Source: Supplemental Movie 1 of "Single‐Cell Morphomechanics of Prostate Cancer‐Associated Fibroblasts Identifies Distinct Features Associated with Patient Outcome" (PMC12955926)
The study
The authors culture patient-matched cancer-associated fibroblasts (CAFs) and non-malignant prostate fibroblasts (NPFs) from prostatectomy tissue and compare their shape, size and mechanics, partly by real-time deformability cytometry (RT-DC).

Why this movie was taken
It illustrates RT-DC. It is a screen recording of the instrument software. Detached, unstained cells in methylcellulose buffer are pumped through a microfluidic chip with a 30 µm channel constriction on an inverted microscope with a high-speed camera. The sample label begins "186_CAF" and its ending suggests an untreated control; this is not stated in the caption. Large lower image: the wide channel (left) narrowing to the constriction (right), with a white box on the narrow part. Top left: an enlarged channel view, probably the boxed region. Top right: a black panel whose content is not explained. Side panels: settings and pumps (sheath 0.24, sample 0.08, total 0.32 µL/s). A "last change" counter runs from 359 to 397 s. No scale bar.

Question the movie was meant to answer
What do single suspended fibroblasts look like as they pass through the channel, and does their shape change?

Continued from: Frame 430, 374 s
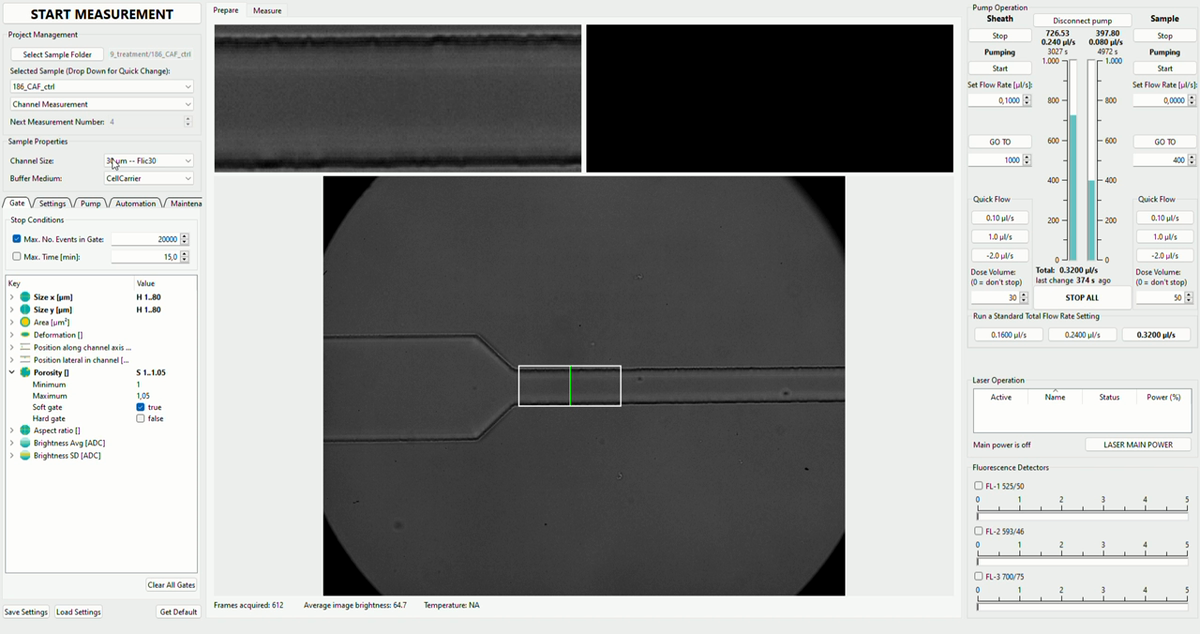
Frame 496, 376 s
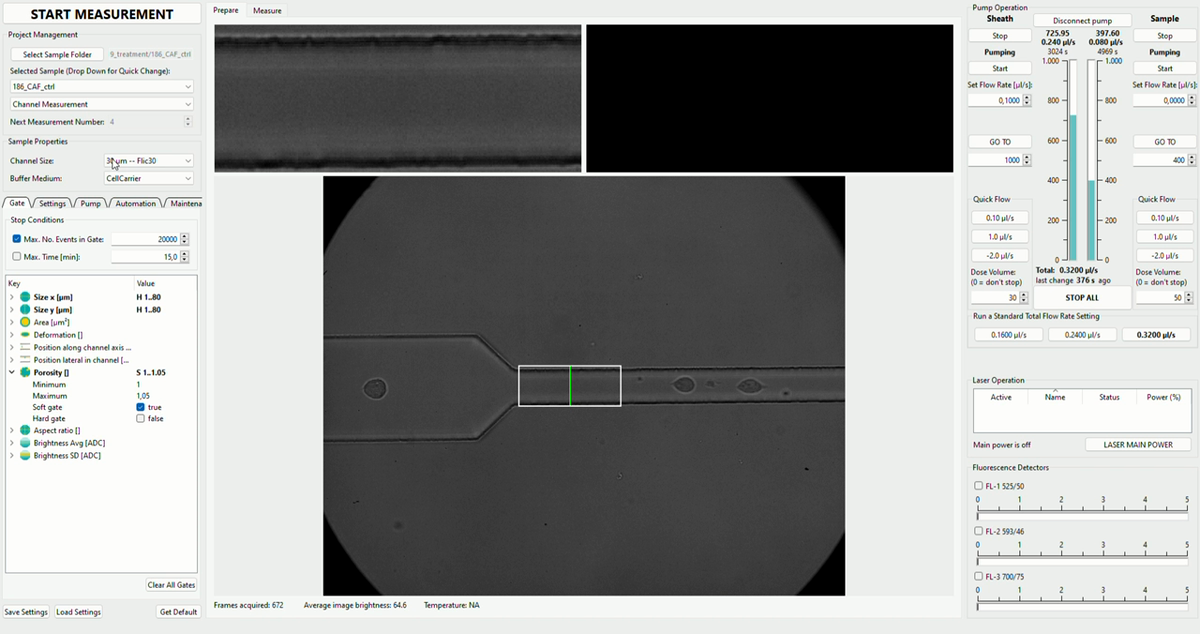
Fibroblasts far inside the constriction are still stretched along the flow, so elongation is not confined to the inlet. By the nominal channel width, two cells about 150 and 200 µm past the inlet measure roughly 20 by 13 and, including its drawn-out points, 26 by 12 µm, with buffer on both sides. This favours sustained shear deforming the cortex and cytoplasm, although slow recoil from inlet stretching remains possible. The leader ends in a point at both ends rather than showing a blunt-backed bullet; retraction fibres kept after detachment could explain this. A ragged fragment of several micrometres lies between them.

Shortly before, three cells in line gave a view of the inlet itself. The rearmost was large and granular, its front in the narrow channel and a thin tail trailing into the taper, about 34 by 20 µm with the tail; the two ahead were about 19 by 14 and 17 by 14 µm. That tail is so thin that a pre-existing protrusion seems likelier than a stretched cell body.

Other single cells near the inlet were about 18–19 by 15 µm, while cells in the wide channel, including one now about 19 µm across, remain nearly round.

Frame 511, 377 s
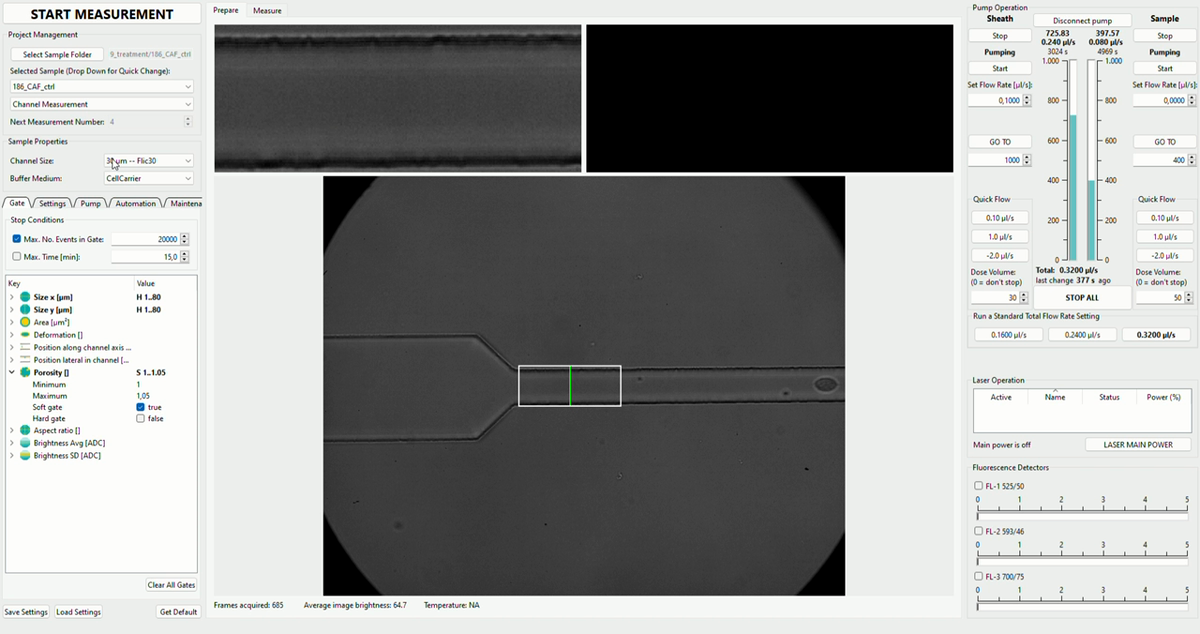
Fibroblasts from this one sample keep responding unevenly to the same flow. Three different cells were caught inside the constriction in under a second, all near the midline and clear of the walls. By the nominal channel width, one about 18 by 15 µm was still nearly round some 95 µm past the inlet. A smaller one, about 13 by 12 µm, was only slightly elongated just inside it. The third, now some 270 µm along, is drawn out to roughly 20 by 12 µm, with tapered ends.

The far cell's shape favours sustained shear over fading inlet stretch. Deformation may build up with time, as a viscoelastic cortex and cytoplasm would allow; in HL60 cells it falls after the inlet and then rises again along the channel (PMC6346011), so the rounder cell could also have been caught in that dip. Yet cells were already elongated near the inlet at 366 and 374 s, so position alone cannot explain the differences. The round cell looks larger in volume and should feel more stress, so it may be stiffer, while the small cell's modest elongation partly fits weaker stress. Unequal starting shapes remain possible.

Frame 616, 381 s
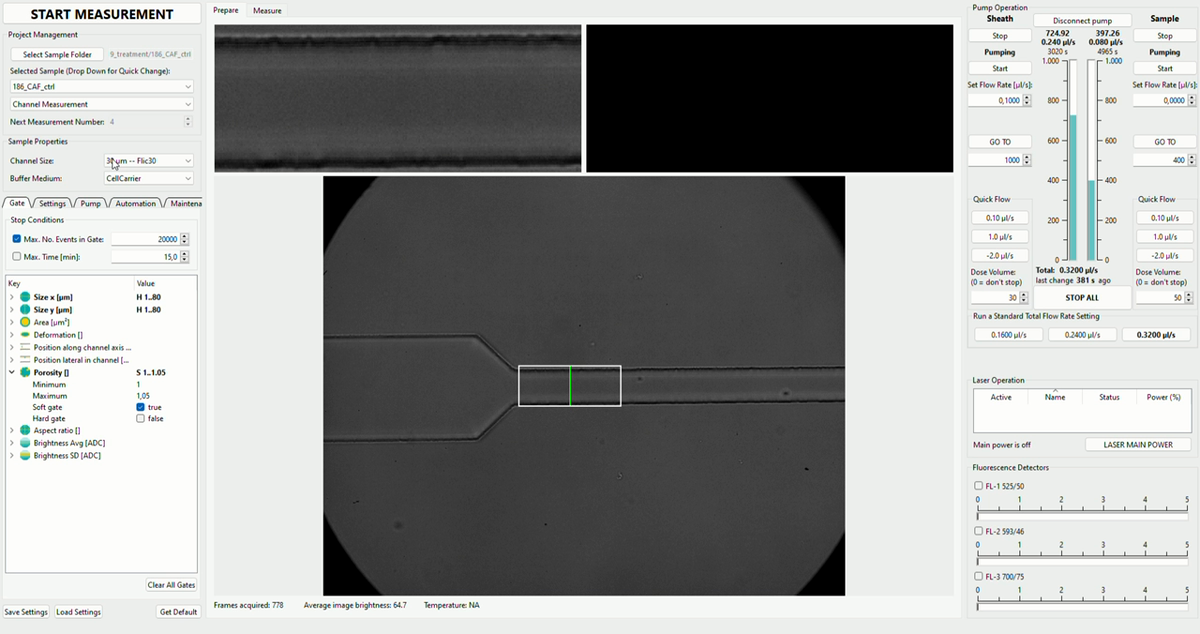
Fibroblasts continue to be stretched by the flow throughout the constriction over these four seconds, with about a dozen glimpsed inside it. The clearest comparison came at one instant: two cells of nearly the same size, about 21 by 15 µm by the nominal channel width, lay about 95 and 250 µm past the inlet with almost the same length-to-width ratio, about 1.4. Elongation is therefore not simply fading with distance, which favours sustained shear, though they are different cells. A much larger one, about 27 by 20 µm, had a similar ratio. Near 379 s a cell about 55 µm past the inlet was roughly 17 by 13 µm.

Some shapes were set before the constriction. Two joined cells in the wide channel included one about 31 by 19 µm, long before meeting the strongest stress, and a rounded cell nearby had a rough, spiky outline, perhaps blebs or folded membrane after detachment. Another cell in the constriction carried a fine thread from its front, probably a retraction fibre.

Near 379 s three rounded cells in contact were upstream, so adherent groups keep arriving. Whether accelerating flow separates them was not seen. Nothing lodged.

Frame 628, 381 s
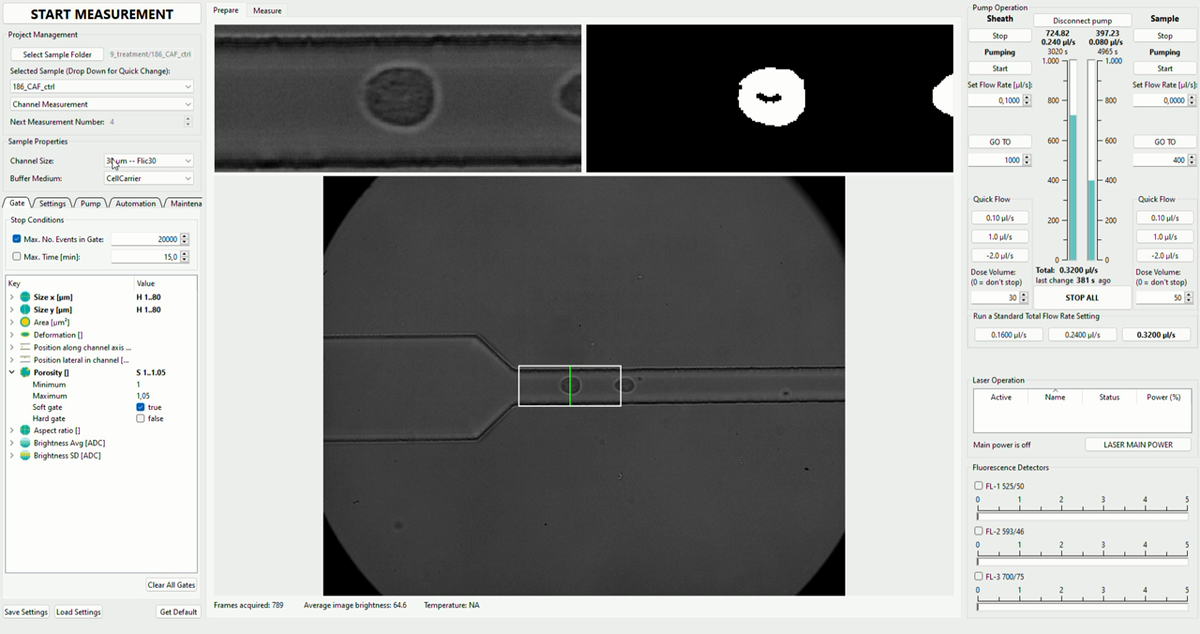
Fibroblasts near the inlet continue to deform by different amounts. One about 30 µm past the inlet, caught first, was strongly stretched along the flow, about 20 by 13 µm by the nominal channel width. A third of a second later, the follower of two cells, about 50 µm in, is only mildly stretched, roughly 16.5 by 15 µm, with clear buffer on both sides. The two have similar outline areas and lie only some 20 µm apart along the channel. Unequal stiffness of cortex and interior, or unequal starting shapes, probably explain more than size or position. A rapid fall in deformation just after the inlet, as described in HL60 cells (PMC6346011), would work in the same direction.

The leader is about 45 µm ahead, at about 17 by 12 µm more elongated than its follower in the same flow. Its visible rear narrows. The gap between them, a few tens of micrometres, is what accelerating flow should leave between two neighbours, but their upstream spacing was not seen.

Just before them, a body of only about 6 by 4 µm passed slightly off the midline, probably a shed bleb or debris.

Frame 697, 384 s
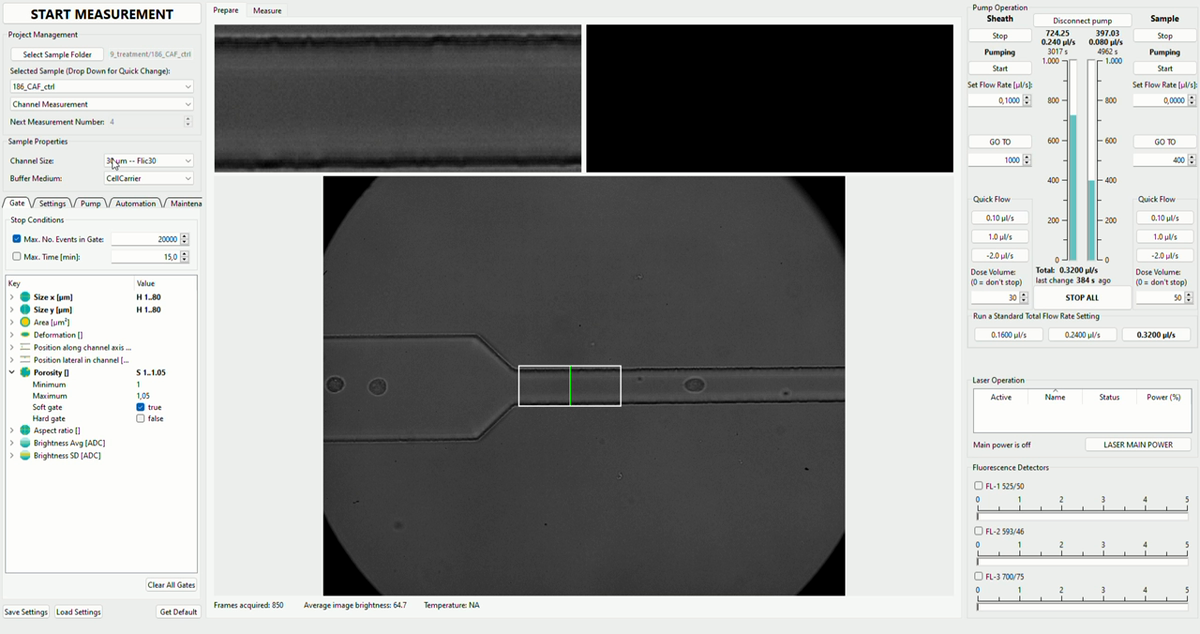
Fibroblasts well inside the constriction are again stretched, while their neighbours upstream stay round, and both states are caught at the same instant. By the nominal channel width, one cell about 155 µm past the inlet measures roughly 18 by 12 µm, with clear buffer on both sides. Two others in the wide channel are nearly round, about 15 µm across and near the midline. Because these cells share the same flow at the same moment, a fluctuation in pumping cannot explain the contrast, although they are still different cells. The stretched cell is a fairly symmetrical oval, and its intact outline suggests the membrane and cortex are bearing this brief load.

Only about 0.15 s earlier a second large aggregate was leaving along the constriction. At least 60 µm of it was in view, with two or more big cells folded against each other and occupying nearly the full width. Like the 370 s clump, it is probably incompletely dissociated tissue or cells stuck by matrix. Its fit to the channel means wall contact cannot be excluded. It had gone by the next look.

Other single cells upstream were mostly rounded, one with a small bud at its rear.

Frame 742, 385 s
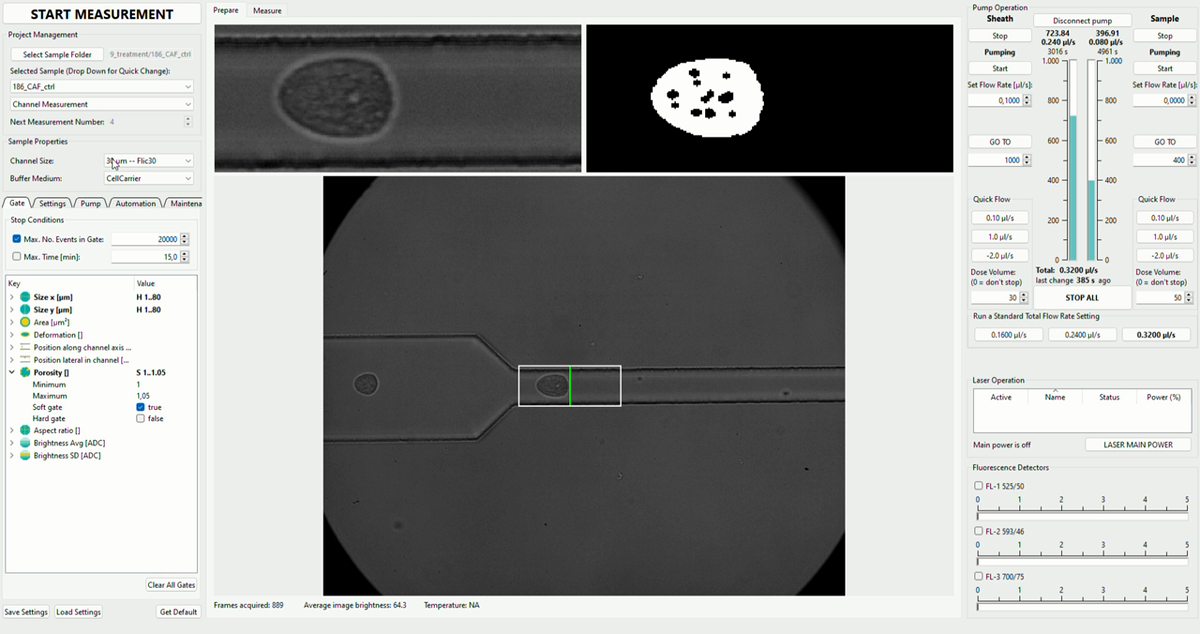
An unusually large fibroblast has entered the constriction and been drawn into an egg shape along the flow. By the nominal channel width it is about 28 by 19 µm, about 30 µm past the inlet near the midline, with buffer on both sides. If symmetric about the flow axis, it has well over twice the volume of the 366 s cell, though it is not alone in size: the 363 s cell was larger. Filling more of the channel it should feel greater stress, yet its length-to-width ratio, about 1.4, is similar to the 366 s cell's, so it may be stiffer. Its dense, granular interior suggests one intact cell; its size could reflect normal variation, cell-cycle stage or senescence. A cell upstream at the same instant is nearly round.

The blunt front and narrower rear need not come from the inlet alone, because two large cells earlier in this second had the same narrowed rear while still in the wide channel.

A chain of three joined cells, about 73 µm long, also passed through the inlet near 384 s, with large and small members in line. A pale, low-contrast body upstream was probably a leaky cell. None of these lodged.

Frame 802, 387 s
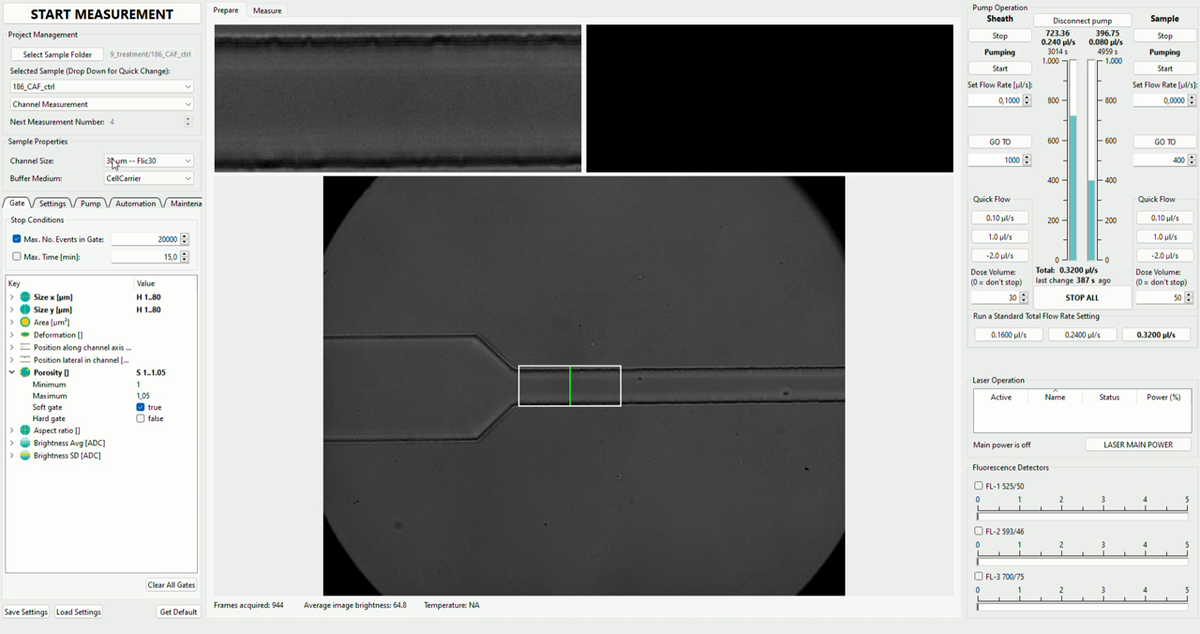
Fibroblasts were caught both at the inlet and well inside the constriction in these two seconds, and most were elongated. One about 155 µm in was drawn out to about 21 by 12 µm by the nominal channel width, while a cell upstream at the same instant was round, about 16 µm across. Another about 180 µm in, about 21 by 14 µm, and one about 35 µm in, about 20 by 15 µm, had a blunt front and narrower or pointed rear.

A cell caught right at the inlet helps to explain that pointed rear. Its rear was still in the taper and its body only modestly elongated, about 17 by 13 µm, yet a fine tail already trailed behind it. A tail this thin probably existed before entry, as a retraction fibre or bleb, rather than being drawn from the whole cell by the flow. Another inlet cell, about 22 by 14 µm, carried a small bud on its front, so such projections can face either way.

Two very large cells were also seen before the constriction, about 36 by 26 and 33 by 22 µm and already narrowed at one end. Each was gone at the next look, so even these did not block the taper.

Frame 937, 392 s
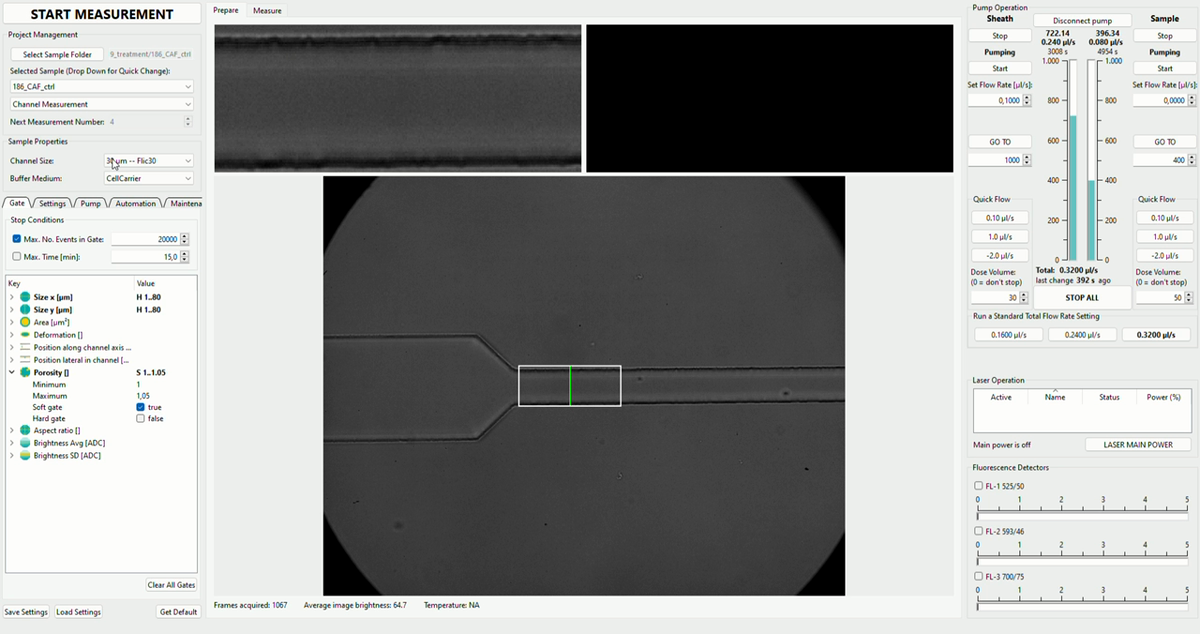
Fibroblasts kept arriving throughout these five seconds, with more than thirty bodies glimpsed and about fifteen of them inside the constriction. Most of those inside were stretched along the flow with buffer on both sides. By the nominal channel width, two following one another near 389 s measured about 21 by 14 and 23 by 13 µm at about 125 and 165 µm past the inlet, and one near 391 s about 22 by 12 µm. Four caught in two pairs shortly afterward were about 18 by 12 µm. Another about 215 µm in was only about 20 by 16 µm, so strength of response still differs between cells in the same flow. Single cells upstream stayed mostly rounded.

Some shapes were not made in the constriction. A cell about 27 by 15 µm was already a teardrop with a trailing tail while still in the taper. A rough, granular cell in the constriction and a ragged body entering the wide channel looked damaged or blebbing.

Near 392 s three rounded cells in contact passed just inside the inlet in a row about 50 µm long, so cell–cell attachment can survive the accelerating flow. The passage then cleared, and nothing accumulated on the walls.

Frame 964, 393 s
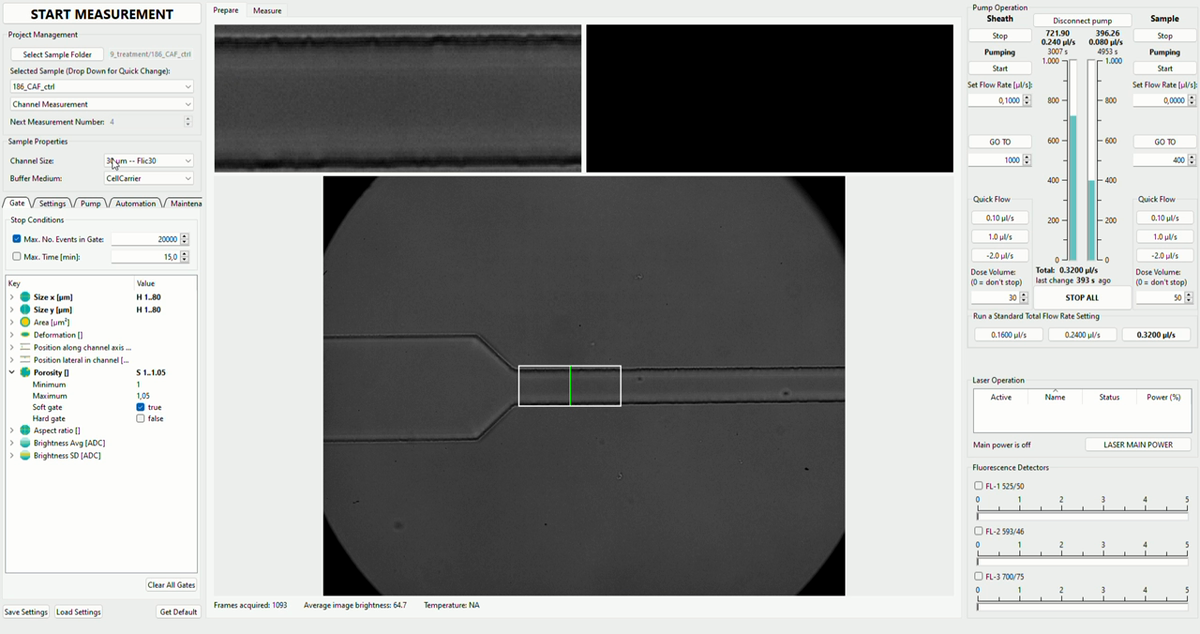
Two very large fibroblasts crossed the constriction within this second, and both were strongly deformed. By the nominal channel width, one about 180 µm past the inlet was a lemon shape about 32 by 16 µm, tapered at both ends. The other, about 120 µm in, was about 35 by 22 µm, with a broad flat front, a narrow rear and folds or dense structures near the front. The second nearly filled the channel, so it should feel the strongest shear, and brief wall contact cannot be excluded. Its outline resembles a single cell, but two closely pressed cells are possible.

Smaller cells were stretched less. Two about 70 µm in were about 17 by 12 and 19 by 14 µm, and one right at the inlet was about 18 by 12 µm with buffer on both sides. Cells in the wide channel and taper, about 13–17 µm across, were round or nearly so. The inlet cell suggests that accelerating flow can stretch some cells as they enter, though it may have been oval beforehand.

A body about 10 by 7 µm passed far along, probably a small cell or large fragment. The channel then cleared without lodging.

